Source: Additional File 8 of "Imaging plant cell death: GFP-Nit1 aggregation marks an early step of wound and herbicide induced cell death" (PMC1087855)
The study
The authors use GFP-tagged markers and time-lapse confocal microscopy in living Arabidopsis seedlings to follow what happens inside plant cells after mechanical wounding or herbicide treatment.

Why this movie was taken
It is part of the description of the local response, in cells directly next to a wound. A cotyledon of the transgenic line N1P2E, mounted in agarose, was cut with a razor blade and a region abutting the wound was imaged. The line expresses GFP fused to the enzyme nitrilase 1 (GFP-Nit1) from the Nit1 promoter; in unwounded cells the fusion is diffuse in cytoplasm and nucleoplasm. One greyscale panel, taken to be GFP fluorescence, shows the full field; another movie shows a detail of it. Frames are understood to be brightest-point projections of confocal Z-series collected every 60 s, starting soon after wounding. The file has 60 frames, about 46 of them distinct. No clock or scale bar is printed, so exact times and scale are unsure.

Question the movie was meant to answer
After wounding, what happens over time to the distribution of GFP-Nit1 and to the shape and position of cells near the wound?

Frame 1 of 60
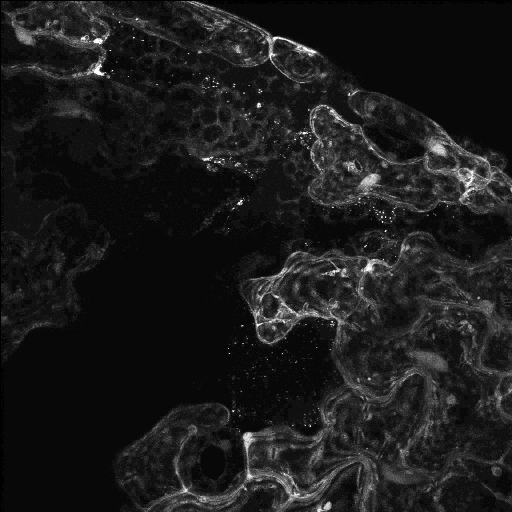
This is the cut edge of an Arabidopsis cotyledon, where interlocking epidermal pavement cells overlie mesophyll. In each living pavement cell a large vacuole presses the cytoplasm into a thin layer against the wall, crossed by strands along which actin and myosin normally drive streaming. Turgor holds the lobed cells stretched against their walls and neighbours. Nitrilase 1 hydrolyses nitriles, including, in other work, the auxin precursor indole-3-acetonitrile (PMC5258727), and its aggregation has been described as an early event in wound-induced cell death (same source). The experiment asks how this normally soluble enzyme is redistributed, and whether cells move or change shape, once a cut removes neighbours and their mechanical support.

The surviving cells still look intact: GFP-Nit1 lines their edges and fine strands, and smooth, spindle-shaped bodies, probably nuclei, are evenly filled. The dark pavement cells between them have lost this diffuse signal, yet some are not empty. One beside the cut holds fine granules scattered across its whole area, and two others contain round, nucleus-sized balls of granules, probably GFP-Nit1 already clustered in and around dying nuclei. A further damaged cell contains a dim, smooth, nucleus-sized disc with no granules, so it may be at an earlier stage. Mesophyll shows beneath as a honeycomb of cytoplasm around dark, chloroplast-sized spaces.

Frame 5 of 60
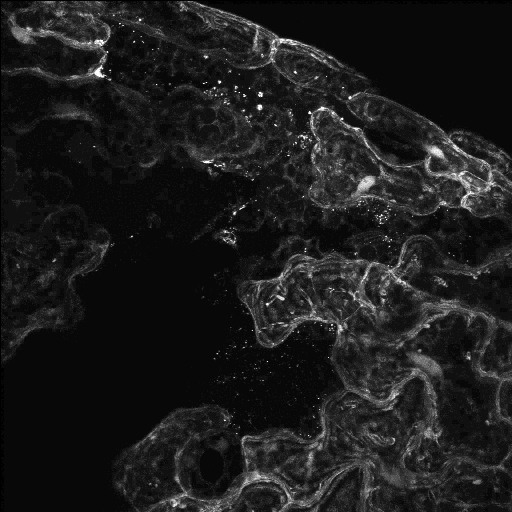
GFP-Nit1 is now clustering in one of the damaged cells: the dim, smooth, nucleus-sized disc stays free of granules for the first three frames, shows its first faint specks at frame 4 and holds four sharp ones by frame 5. This is a change from diffuse to granular within about two minutes, probably in a dying nucleus, because the spots appear within the outline of the disc and the rest of it keeps its dim fill. Another granular ball, under the isolated cell near the margin, is already tightening. The granular group in the upper damaged region is starting to shift relative to its neighbours, so some dying contents are not fixed in place.

The surviving pavement cells are alive and active, and respond differently. In the lobed cell projecting into the wound, bright strands and knots thread across the vacuole, then disappear or reform elsewhere within a minute. This is probably actin-myosin streaming, perhaps stirred up by wounding, though there is no unwounded cell here for comparison. The short rods and paired streaks may be organelles outlined by cytosol or moving bodies caught in successive Z sections. Their nuclei remain evenly filled and their lobed outlines hold.

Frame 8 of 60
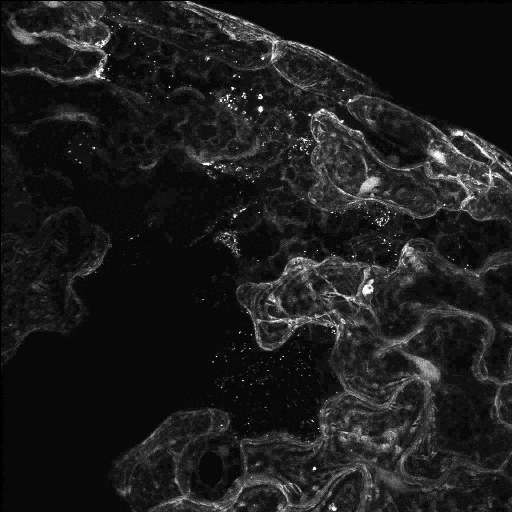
Clustering is spreading through the disc in the damaged cell: its granules rise from four to about nine by frame 8, many of them along its rim, as if GFP-Nit1 were collecting at or near the edge of a dying nucleus. The granular ball under the isolated cell keeps shrinking, and the group in the upper damaged region slides toward the isolated cell while drawing closer together, probably as its dying protoplast pulls away.

The surviving pavement cells instead gather cytoplasm into thicker strands and move it in lumps. In the lobed cell projecting into the wound, short rods and knots give way to a branched web crossing the vacuole. A compact bright mass appears just across that cell's inner boundary, in the neighbour behind it, and is still there a minute later, reshaped, with a dark centre. Similar rounded bodies pass near the boundary above the nucleus facing the gap but are gone by the last frame. They are probably cytosol pooled around plastids or other organelles, being few and much larger than the granules.

The nucleus of the cell beside the gap becomes teardrop-shaped, tapering into a strand, as if pulled by its cytoskeletal attachments. It also brightens clearly while other nuclei do not, perhaps because it is turning or rising into the imaged volume. Cell outlines hold.

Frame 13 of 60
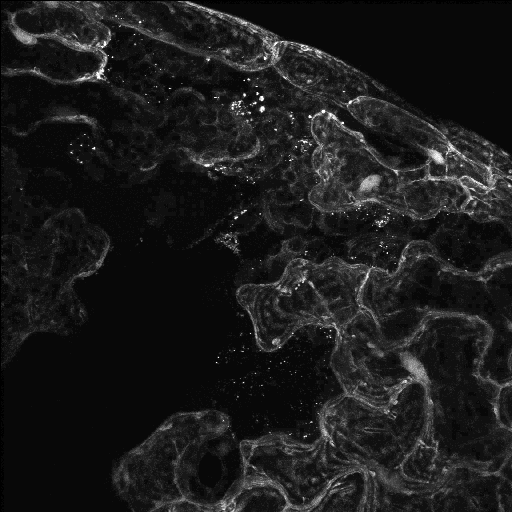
The dying cells are now consolidating their granules while the survivors quieten. In the damaged cell's nucleus-sized disc the granule number levels off at about ten, so clustering there took only a few minutes. The ball under the isolated cell tightens into a smaller clump. In the upper damaged region the granular group is still travelling toward the isolated cell, though more slowly, and packs closer together; by now it has moved more than its own width relative to the surrounding tissue since the start. It is probably being carried by a shrinking protoplast, whereas the few large round spots beside it shift much less.

In the surviving lobed cell beside the wound, the strand web has largely dispersed, leaving GFP-Nit1 mostly in the thin cortical layer. The bright mass in the cell behind it lasts one more minute and then vanishes, which favours pooled cytosol carried by streaming over a stable aggregate. A smaller ring-like body settles in the projecting cell's lower lobe before the mass disappears and stays there for several minutes, perhaps cytosol around a lodged organelle.

The nucleus beside the opened gap loses its long tapered tail, becoming a blunter spindle with little net movement, so its earlier distortion was reversible. Outlines of intact cells hold, and none shows comparable clustering of GFP-Nit1.

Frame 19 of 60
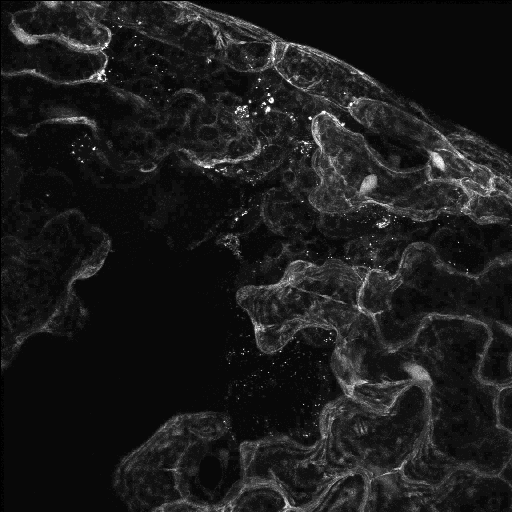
The granular contents of the dying cells are starting to shrink. In the opened cell beside the projecting lobe, granules still fill most of the space between the living neighbours, but the field is now about a tenth narrower than it was at frame 13, with its rim turning inward. The nucleus-sized groups also contract: the one that began as a smooth disc keeps about ten granules in a slightly smaller circle, and the one under the isolated cell is now a compact clump. The cell's turgor is presumably lost, so its protoplast may be pulling off the wall, but no membrane is labelled.

The surviving pavement cells keep moving cytoplasm in brief bursts, and their nuclei are turned and pulled with it. GFP-Nit1-rich knots flare for only a minute or so: a curl in one lobe, a bright mass in a cell along the margin, a lump beside a shared wall. The ring-like body in the projecting cell's lower lobe has also gone. This turnover again favours streaming over stable aggregation.

Beside the opened gap, the nucleus holds its spindle shape for several minutes, then shortens and swings sideways in the last step. A strand now runs from it to a wedge of cytoplasm in the corner facing the gap, probably reflecting cytoskeletal pulling. The outlines of the living cells hold, with no clear movement into the wound.

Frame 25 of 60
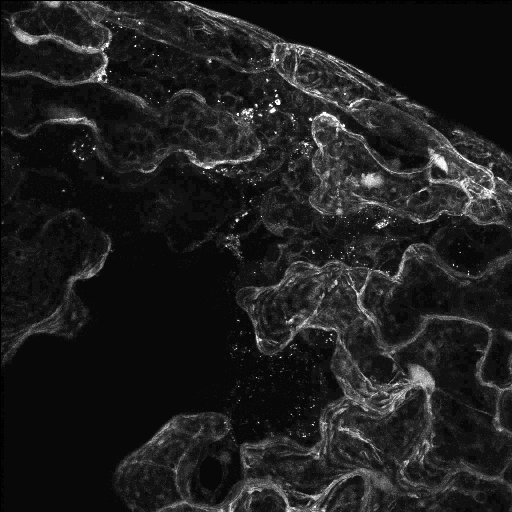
Cytoplasm is gathering around the nucleus of the living cell beside the opened gap. The few strands linking that nucleus to the gap-facing corner become a dense fan converging on it. A GFP-Nit1-rich knot appears next to the nucleus one minute before the end, then gives way to these strands. Meanwhile the nucleus changes from a slanted spindle to a broad dome but stays nearly in place. This probably reflects actin bundles being rearranged and pulling on it. In other work, touching plant cells can draw the nucleus and cytoplasm toward the contact site (PMC2435237), but here only the attachment is changing, not the position.

The isolated cell's nucleus also becomes rounder and less sharply bounded, perhaps by turning or shifting in depth. Elsewhere streaming stays episodic: a coiled mass in the cell below lasts about a minute, and new strands cross the projecting cell.

The dead neighbour in the gap continues to contract: its field of granules draws in at the sides while the surrounding living walls stay where they are. The nucleus-sized granule groups are compact too. An upper pavement cell now shows a more continuous lobed outline, suggesting it is intact and has come into better focus, or is pressing up beside its shrinking neighbour. Intact cells still show no comparable clustering, and their outlines hold.

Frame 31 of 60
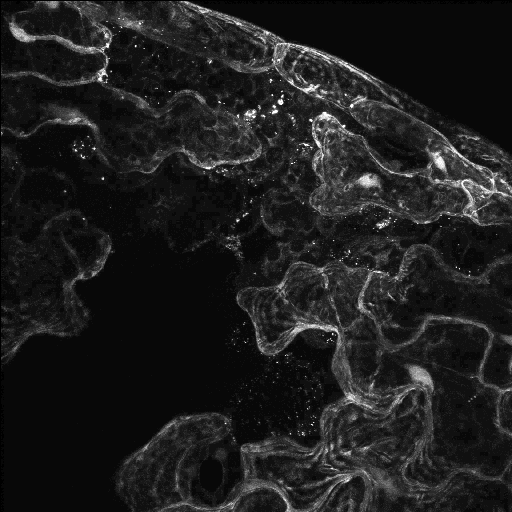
The dead cell in the gap is visibly detaching from its living neighbours. Its granules now end in a smooth, curved front, and a granule-free strip has opened between that front and the wall of the living cell beside it. The wall itself has not moved, so the dying contents are shrinking away from it. A few granules stay behind under the projecting lobe and outside its tip, perhaps stuck to the wall.

In the living cell beside the gap, the dense fan of strands at the nucleus thins. A mass collects at that cell's gap-facing corner for about a minute and spreads away, leaving GFP-Nit1-rich cytoplasm along the wall facing the gap. In the projecting lobe, strands crossing the vacuole disperse and a band then brightens along its concave edge. A thin, persistent wall runs from the concave corner to the boundary behind, so the lobe and this nucleus belong to different cells, each moving its own cytoplasm to the side exposed by the wound. Reorganised actin bundles are the likely cause, though actin is not labelled.

The nucleus draws out from a dome into a slanted teardrop but hardly moves, and the isolated cell's nucleus regains a spindle shape, so both distortions look reversible. Some fine parallel lines on curved lobes may be Z-step contours rather than strands. Intact cells neither cluster GFP-Nit1 nor clearly change outline.

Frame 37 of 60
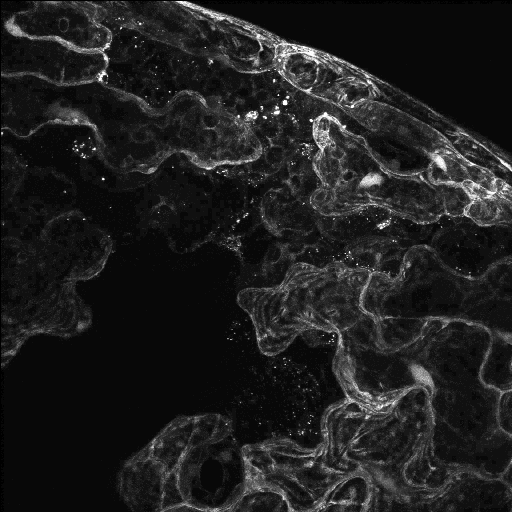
The surviving pavement cells keep redistributing cytoplasm from place to place, now most vigorously along the cotyledon margin. In a marginal cell, a GFP-Nit1-rich strand crosses the vacuole for a minute, returns with a bright knot two minutes later, then gives way to curved strands and loops. In the isolated cell beside it, cytoplasm collects in the wound-facing lobe and dark, rimmed bodies, probably plastids excluding the fusion, settle near the nucleus. Actin-myosin transport would explain changes this local and fast.

Beside the opened gap, the bright band along the projecting lobe fades within about three minutes, so that gathering on the exposed side was temporary; in the neighbouring cell cytoplasm later thickens along the wall below the nucleus, which stays tapered and in place. Nuclei of living cells remain evenly filled.

The dead cell in the gap keeps shrinking: the strip free of granules beside the living wall widens, and the granules look more crowded within the domed remnant. The granular disc in the other damaged cell has become a tight ball with about the same number of granules, so it is condensing rather than losing them. Outlines of intact cells broadly hold, and neither GFP-Nit1 clustering nor wound-directed movement is seen in them.

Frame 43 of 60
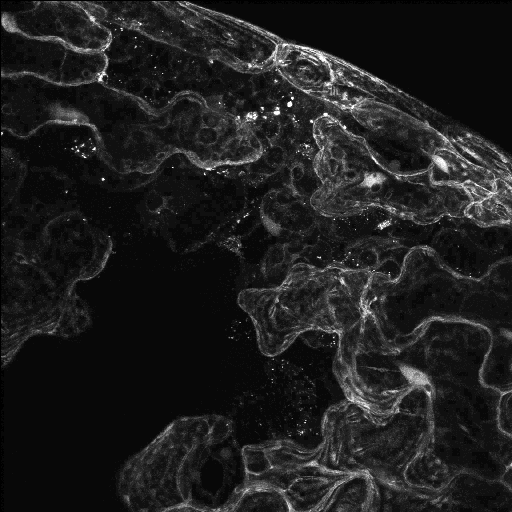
The surviving pavement cells switch between loosely spread cytoplasm and focused strands, now most clearly at the corner where the projecting lobe, the cell behind it and the cell below it meet. The sinuous boundary there gains extra strands, which within the last few minutes converge on a bright star-shaped node. This is probably a temporary gathering of actin-guided cytoplasm in the cells that meet there, not one stream across a single vacuole. In the cell below, a fine strand also crosses the vacuole to the nucleus beside the gap, which leans toward the wound without clearly travelling there.

In the isolated cell, cytoplasm drains from the wound-facing tip, while the smooth nucleus becomes notched and irregular. Dark rounded bodies lie against it, probably plastids pressing into it or masking part of its signal.

A mesophyll cell beneath the damaged area brightens in a filled crescent against its wall that lasts several minutes, perhaps a nucleus moving into view; its rounded outline does not clearly grow.

The dead cell in the gap remains contracted into a domed field of granules, clearly separated from the living wall beside it. The granular nucleus-sized balls stay compact. Granules remain outside intact cells, whose outlines hold, so streaming still explains the changes in the living cells better than GFP-Nit1 aggregation.

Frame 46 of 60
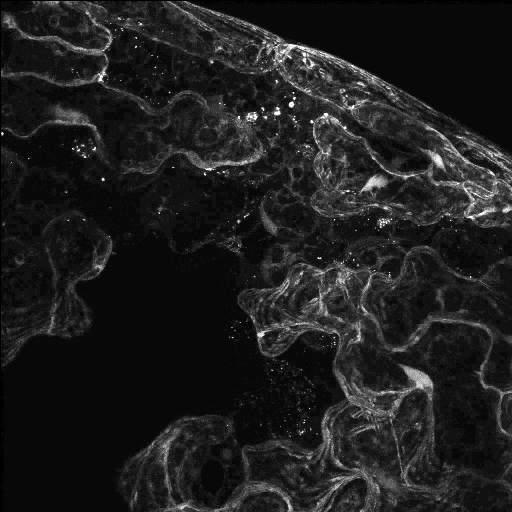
The movie ends with two states side by side: living cells still streaming, and a dead neighbour shrunk to a granular remnant. In the opened cell the field of granules is about a third narrower than at frames 13–15, and a broad clear strip separates it from the living wall, which has not moved in to fill it. The damaged cell's nucleus-sized group, once a smooth disc, is a compact granular ball.

The surviving pavement cells are still remodelling the strands that hold their nuclei. In the isolated cell, a strand reaches from the nucleus to the wound-facing side for about a minute; as it breaks up, the irregular nucleus draws out into a smooth teardrop pointing that way. Beside the opened gap, the nucleus changes from a spindle to a curved wedge against its corner. Actin-based tension probably shapes both, but neither nucleus clearly travels.

The star-shaped node disperses within a minute, leaving the continuous line of cytoplasm along the shared cell boundary. In the projecting lobe, cytoplasm first brightens around the lower tip, then forms a band across its base; a separate knot appears near the concave corner. The cell below gains a long straight strand. Outlines hold, so streaming remains the simplest explanation for the changes inside intact cells.

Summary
Cotyledon pavement cells hold GFP-Nit1 in cytosol and nucleoplasm, while a turgid vacuole keeps their outlines stretched. After the cut, cells of two kinds lie side by side. Survivors keep diffuse GFP-Nit1 and stream; damaged neighbours lose the diffuse signal, carry granules and shrink.

Over about 45 min (nominally one frame per minute, start uncertain), one damaged cell changed as we watched: a smooth, nucleus-sized disc had no granules in frames 1–3, four by frame 5 and about ten from frame 8, then tightened into a compact ball. Other damaged cells were already granular at frame 1. One granular group travelled about twice its own width relative to the tissue, mostly by frame 13. In the opened cell beside the projecting lobe, the granule field began to narrow after frame 13–15, had a curved front by about frame 31 and was about a third narrower by frames 44–46. Survivors rebuilt strands and knots within minutes, probably by actin and myosin, although neither is labelled. Their nuclei were reshaped but hardly travelled. The whole tissue drifted slightly in one direction, so this is not migration.

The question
The movie answers much of it. In damaged cells GFP-Nit1 changes from diffuse to granular, seen directly in one nucleus-sized body (frames 3–8) and already done elsewhere. The dying contents then contract and detach from living neighbours (frames 19–46). In other work, Nit1 aggregation is described as an early event in wound-induced cell death (PMC5258727); here death itself is inferred, as no death dye was used. Intact neighbours keep evenly filled nuclei and move cytoplasm only temporarily; I saw none become granular. Their walls beside the gap stay in place, so they do not visibly fill the space. The file has no unwounded control, scale or depth information, so small swelling, or upward bulging of the upper pavement cell and the mesophyll, cannot be excluded.

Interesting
1. Granulation is quick and contraction slow. The disc gained its granules in about five minutes, many at its rim, and then condensed over tens of minutes without gaining many more; the ball under the isolated cell, granular at frame 1, shrank within about 12 min. GFP-Nit1 may cluster in or on a nucleus before it collapses. Confidence is high for the sequence, moderate for a nucleus; a nuclear-envelope marker, a death dye and single optical sections would test it.

2. The opened cell's contents pulled away while the neighbouring wall stayed put, leaving a few granules behind. This looks like a dead protoplast shrinking off its wall, but drying or settling of debris could contribute. Confidence is moderate to high for contraction, lower for cause; plasma-membrane and wall markers would test it.

3. The nucleus beside the gap changed from spindle to dome to wedge with little net travel, and became about twice as bright while those of the isolated and a marginal cell changed by about a tenth. Cytoskeletal tension may turn and compact a tethered nucleus, or it may simply have come into focus; added nuclear import is also possible. Confidence is moderate for reshaping, low for a wound cause. Actin and nuclear markers, actin inhibitors and unwounded controls would test it.

